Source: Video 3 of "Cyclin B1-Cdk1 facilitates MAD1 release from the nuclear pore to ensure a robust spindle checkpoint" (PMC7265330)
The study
The authors use human RPE1 (retinal pigment epithelial) cells to ask how cyclin B1, the partner of the mitotic kinase Cdk1, is directed to particular places as cells enter mitosis, and what its relationship with the spindle checkpoint protein MAD1 does.

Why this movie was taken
It shows one of two independent mutant clones, filmed for comparison with unmutated parental cells. This is clone 8B12, in which CRISPR/Cas9 changed two acidic residues of MAD1 (E53K/E56K) in both alleles. One allele of cyclin B1 is tagged with Venus and one allele of MAD2, a checkpoint protein that binds MAD1, with Ruby. Left panel: cyclin B1-Venus, grey. Middle: Ruby-MAD2, grey. Right: merge, cyclin B1 green and MAD2 red. No drug is mentioned. Live spinning disk confocal imaging, stated as one image every 2 min; the printed clock runs from 00:00:00 to 00:53:13 over 26 frames. No scale bar is given. The round play button at upper right is a graphic overlay, not part of the cell.

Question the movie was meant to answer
Where are cyclin B1 and MAD2 in this MAD1 mutant cell, and how do their locations and brightness change over the recording?

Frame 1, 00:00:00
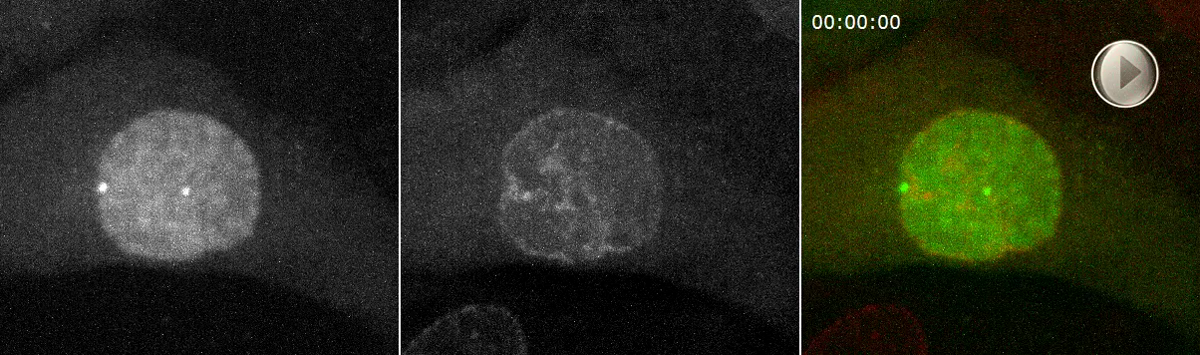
This cell is in late prophase, just before nuclear envelope breakdown, with the mitotic kinase already moved into a still-closed nucleus. Cyclin B1 builds up in the cytoplasm during G2, and its import rises sharply once Cdk1 is activated. Here cyclin B1-Venus is clearly higher in the nucleus than in the cytoplasm, and its smooth, sharp boundary indicates an intact envelope. Two compact cyclin B1 foci, one at the nuclear edge and one overlying the nucleus, are almost certainly the separated centrosomes.

In interphase, MAD1 holds MAD2 at nuclear pores; after breakdown, both are recruited to unattached kinetochores, where they generate the signal that restrains the APC/C and so protects cyclin B1 from destruction. Ruby-MAD2 still outlines the nucleus. Its internal strands and patches, concentrated toward the peripheral centrosome, are probably pore-bearing envelope folds, although some could be early kinetochore signal. A neighbour shows a MAD2 rim but little cyclin B1, as expected for a cell earlier in the cycle.

The E53K/E56K mutation reverses two charges on MAD1, presumably to weaken cyclin B1 binding. The test is whether cyclin B1 still joins MAD2 at kinetochores, and whether MAD2 still leaves the pores on time.

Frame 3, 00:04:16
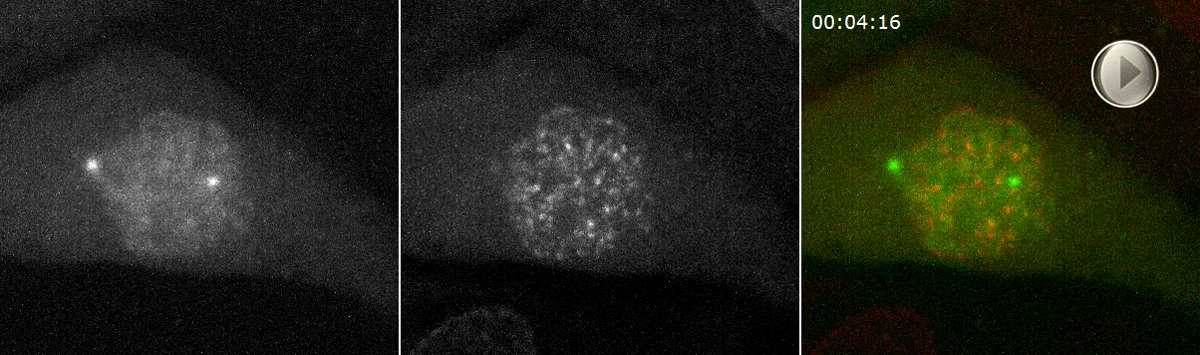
The nuclear envelope breaks down, and unattached kinetochores load MAD2. The barrier is probably already leaking at 02:09: the MAD2 rim still encloses the nucleus, but nuclear cyclin B1 falls from about three times the nearby cytoplasmic level to 2.4 times, and its boundary softens. The nuclear margin also pulls in beside the outer centrosome, probably through microtubule forces. By 04:16 the boundary is ragged, the excess is about twofold, and cytoplasmic cyclin B1 has risen. This is better explained by mixing than by destruction, since APC/C-driven loss would dim the whole cell.

Between 02:09 and 04:16 MAD2 largely exchanges its rim and strands for dozens of puncta, as expected of kinetochores, with short arcs of probable envelope remnant at the edge. The mutant MAD1 therefore still supports MAD2 recruitment. In the parental companion movie, discrete MAD2 puncta are already present while a rim still surrounds the nucleus, so recruitment looks later in this mutant cell.

Cyclin B1 shows no obvious matching puncta, only a slight average excess at MAD2 sites, well below the parental cell's. It stays on the centrosomes, which move further apart, and a faint streak from the outer one is probably early spindle microtubules.

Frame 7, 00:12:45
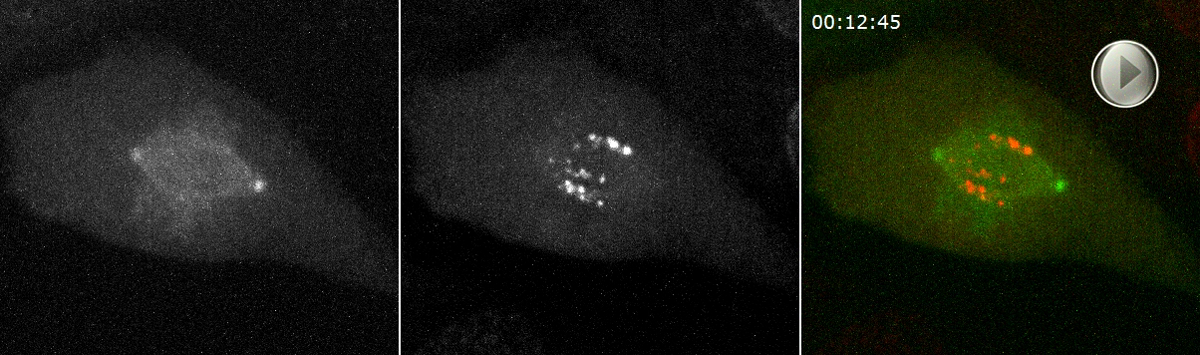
The cell is in prometaphase, building a bipolar spindle while its kinetochores progressively attach. MAD2 first concentrates into fewer, brighter kinetochore foci by 08:30, then drops to perhaps fifteen clear ones by 12:45. This probably reflects microtubule attachment stripping MAD1–MAD2 from some kinetochores, although clustering and focus also affect the count. The strongest remaining foci flank the spindle, where kinetochores probably still lack stable end-on attachments, so checkpoint signalling likely continues.

Cyclin B1 now marks a spindle stretched between the poles, presumably through binding to microtubules and their associated proteins. Pole separation barely changes, so the spindle takes shape mainly by organising microtubules and chromosomes between them. The centrosome foci dim, one more than the other, perhaps partly from focal tilt, but cytoplasmic cyclin B1 shows no obvious collapse.

Recruitment of cyclin B1 to kinetochores is weak but not absent. A small cyclin B1 focus sits on the brightest MAD2 cluster at 10:37 and 12:45, while most other foci have no clear partner. On average MAD2 sites exceed their surroundings by about 6–9%, against about 20% in the parental companion cell at similar times. Some almost equally bright MAD2 foci lack much cyclin B1, so spill-over between channels is an unlikely cause. Reversing three charges in this MAD1 segment severely impairs cyclin B1 binding in vitro (PMC7298293); residual binding to mutant MAD1 or another receptor could explain what remains.

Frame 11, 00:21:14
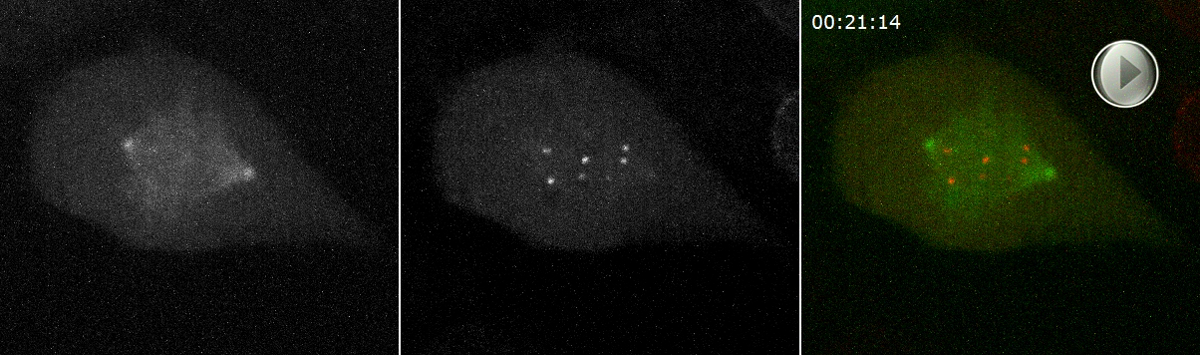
Most remaining kinetochores are silencing their checkpoint signal, probably as microtubules form stable end-on attachments and dynein helps strip MAD1–MAD2. The MAD2 clusters flanking the spindle still persist at 14:52, shrink to a few bright foci by 16:59, and give way to about six small, weaker ones by 21:14. Diffuse MAD2 remains, so bleaching alone cannot explain the selective loss, though focus may hide some foci.

The last signalling kinetochores lie scattered between the poles rather than in one plate, suggesting that some chromosomes are still attaching or aligning. Even a few can restrain the APC/C, which fits cyclin B1 persisting in the cytoplasm, along the spindle and at both poles, with a fan of signal now at the outer pole. The brightest MAD2 cluster keeps its small cyclin B1 focus at 14:52 and 16:59; when that cluster disperses by 19:06 the cyclin B1 focus goes too, and the remaining MAD2 foci have no convincing partner. This parallel loss suggests that a little cyclin B1 was held at that kinetochore group while it was unattached.

The cell also rounds up as its blunt end retracts, probably through adhesion loss and cortical tension, while the opposite tail remains.

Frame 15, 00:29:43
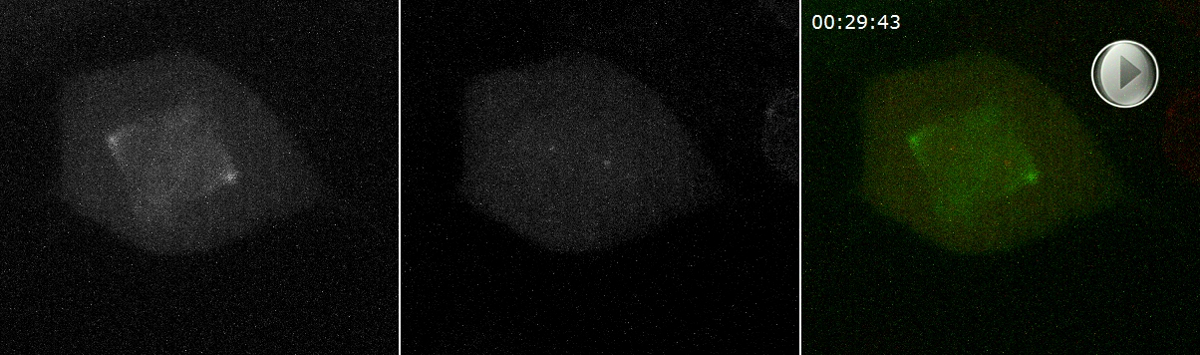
Checkpoint signalling is nearly extinguished, yet the cell has not entered anaphase. The sharpest drop comes by 23:21, when the bright MAD2 foci give way to a few dim ones, and only two faint points remain at 29:43. They lie along the pole-to-pole axis, one toward each pole, so they are probably kinetochores of late-aligning chromosomes; MAD2 carried poleward by dynein is an alternative. Their flickering brightness suggests focus contributes too.

Pole separation is essentially unchanged, consistent with late prometaphase or metaphase. Cyclin B1 still marks both poles and the spindle, with haze flanking the middle that may include chromosome-associated protein. Its overall signal fades slightly, but diffuse MAD2 dims too, so bleaching could explain this and APC/C-driven destruction is not yet demonstrable. Weak residual checkpoint output may still restrain the APC/C.

The long tail now retracts strongly, leaving the cell compact around its spindle as rounding continues.

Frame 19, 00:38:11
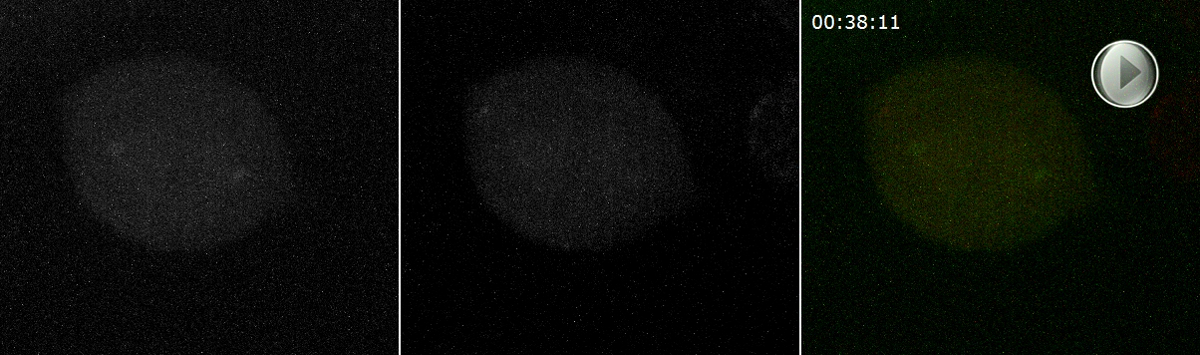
The cell satisfies its spindle checkpoint and begins destroying cyclin B1, about half an hour after envelope breakdown. One faint MAD2 point persists at 31:50 and none is clear on the spindle by 33:57. With the last kinetochores silent, APC/C–Cdc20 is probably released to ubiquitinate cyclin B1 for proteasomal degradation.

Cyclin B1 weakens modestly by 33:57, and the structured pools then lead the loss. By 36:04 the pole signal has fallen by almost half and the excess across the mid-spindle, probably including chromosome-bound protein on a metaphase plate, by about a quarter, while the cytoplasm has lost only about a tenth. By 38:11 the poles keep roughly a third of their 33:57 signal, the mid-spindle haze has nearly merged into the cytoplasm, and the cytoplasm has itself dimmed by about 30%. Diffuse MAD2 falls by only about 13%, so bleaching alone cannot explain this loss, which makes destruction convincing where it was ambiguous before. The order agrees with other human cells, where cyclin B1 disappears from chromosomes, spindle and centrosomes before the cytoplasm because of degradation rather than displacement (PMC11445581).

Pole separation is still almost constant, so the spindle shows no anaphase elongation; unlabelled chromatids leave their separation unseen. Falling Cdk1 activity, together with separase activation, should soon permit it. The remaining tail shortens further, completing most of the rounding.

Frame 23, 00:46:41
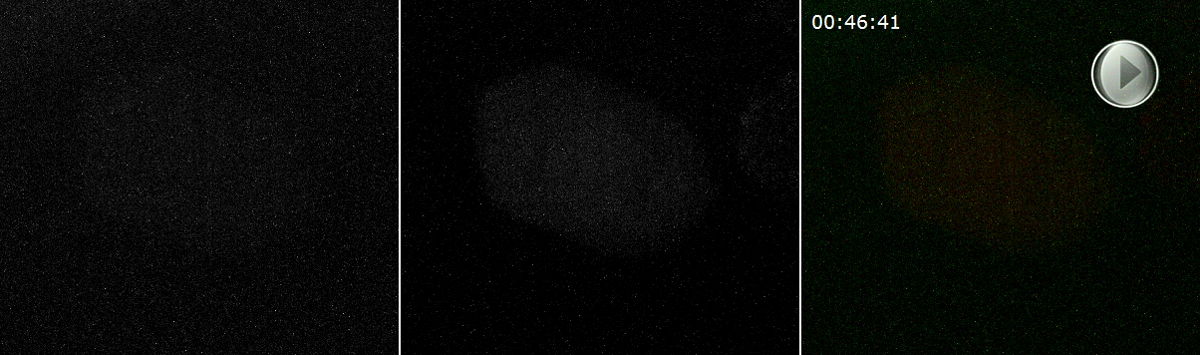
The APC/C carries cyclin B1 destruction almost to completion, and the cell probably passes from metaphase into anaphase. Cyclin B1 is lost from both poles by 40:19, then the cytoplasmic pool declines until the cell is barely above background at 44:34–46:41. Diffuse MAD2 dims far less, so the cell is still in focus and bleaching cannot account for the loss. No MAD2 foci return to the spindle, consistent with a checkpoint that stays silent while degradation runs.

The cell keeps its rounded form until about 44:34, then by 46:41 lengthens roughly along the former pole-to-pole axis, and one flank flattens. This fits anaphase elongation, as falling Cdk1 activity lets the spindle lengthen and the cortex reorganise. With the poles no longer marked and chromatids unlabelled, anaphase onset itself cannot be timed, and early respreading could also change the shape. No cleavage furrow is clear yet.

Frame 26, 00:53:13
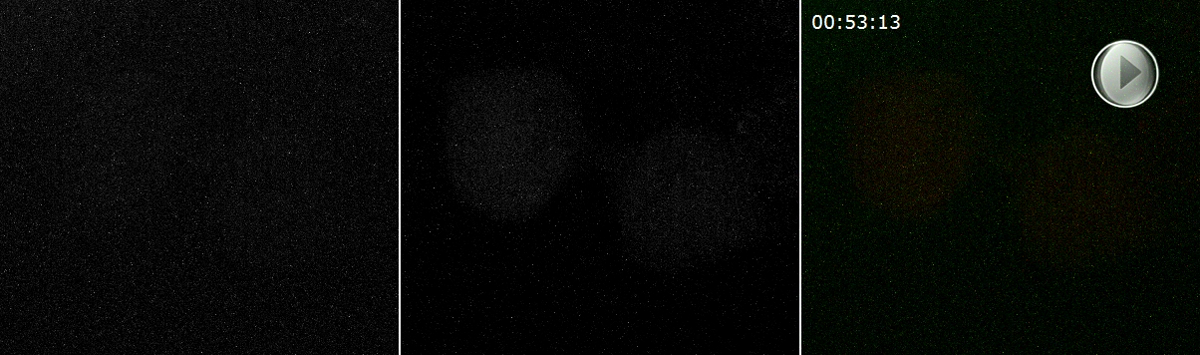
The cell divides in two, completing the mitotic exit that cyclin B1 destruction made possible. As Cdk1 activity falls, signals from the anaphase spindle typically activate RhoA at the equator, where an actomyosin ring contracts. Here the MAD2-filled cytoplasm is indented on both flanks by 48:56, more deeply on one, and is pinched into two bodies with only a narrow contact by 51:05. By 53:13 the daughters have moved apart, probably through respreading and traction. This supports reading the elongation at 46:41 as anaphase. A faint strand of MAD2-bearing cytoplasm still spans the gap, probably the intercellular bridge around a forming midbody, as expected because abscission usually takes much longer than furrowing.

Cyclin B1 stays barely above background. MAD2 is diffuse in both daughters, slightly brighter in one, perhaps because of focus, with no foci or clear nuclear rim yet.

Furrowing comes about 45 minutes after envelope breakdown, so this mutant can load and clear MAD2, then divide. Chromosome segregation accuracy and checkpoint strength remain untested here.

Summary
Cyclin B1–Cdk1 drives mitosis, and kinetochore-bound MAD1–MAD2 restrains the APC/C, which destroys cyclin B1, until chromosomes attach. At 00:00 cyclin B1 fills the still-closed nucleus and marks both centrosomes, while MAD2 outlines the nucleus. Nuclear cyclin B1 starts to leak by 02:09, and by 04:16 the envelope has broken down and MAD2 has loaded onto kinetochore-like puncta. By 12:45 a bipolar spindle carries cyclin B1, and about fifteen clear MAD2 foci remain; the brightest cluster also carries a little cyclin B1. The MAD2 foci dwindle, probably as microtubules attach, to two faint points at 29:43 and none clear by 33:57. Cyclin B1 then falls, first at the poles and mid-spindle and fastest overall between 36:04 and 40:19, when the poles vanish; it is near background by 44:34. Diffuse MAD2 falls less, so APC/C-driven destruction is the best explanation. The cell elongates by 46:41, probably in anaphase, furrows by 48:56, and forms two daughters joined only by a faint strand at 53:13. The mutant cell therefore completes furrowing, although the fidelity of segregation is unseen.

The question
Cyclin B1 moves from nucleus and centrosomes (00:00) to cytoplasm, poles and spindle (12:45–29:43), fades to faint poles by 38:11, and is almost gone by 53:13. MAD2 moves from the nuclear rim to kinetochores (04:16), brightens by 08:30, then declines focus by focus until only diffuse protein remains. Cyclin B1 is reduced at MAD2-bearing kinetochores rather than wholly absent: a small focus rides on the brightest MAD2 cluster from 10:37 to 16:59, but the average excess at 10:37–12:45 is about 6–9%, against about 20% in the parental companion movie. That fits impaired recruitment through mutant MAD1. The parental cell also shows MAD2 puncta while a nuclear rim is still present, which this cell does not, and at 49:59 it still has MAD2 foci and cyclin B1 on its poles, when this cell has already furrowed. The movie answers the descriptive question clearly, but comparing single cells cannot establish altered timing or checkpoint strength.

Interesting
First, cyclin B1 is lost in a spatial order. From 33:57 to 36:04 the poles lose almost half their signal and the mid-spindle excess about a quarter, while the cytoplasm loses about a tenth. This fits other human cells, where chromosome, spindle and centrosome pools are degraded before the cytoplasmic one (PMC11445581), so the mutation has not visibly abolished that order. Confidence is moderate, because focus affects small poles; labelling DNA and fitting decay rates for each pool in z-stacks, with proteasome inhibition as control, would test it.

Second, rounding is slow: a long tail persists at 12:45 and is still shortening around 38:11, after cyclin B1 has begun to fall. Adhesions may be releasing late. The shape change is clear, but its link to the mutation is unknown; adhesion and myosin markers in many mutant and parental cells would show whether it is typical.

Third, MAD2-bearing strands inside the prophase nucleus gather toward one centrosome, and the other mutant clone's nucleus shows similar strands. Microtubules may be folding the envelope there before breakdown. Confidence is low to moderate; lamin, nuclear-pore and kinetochore markers in z-stacks, with brief nocodazole or dynein inhibition, would discriminate.

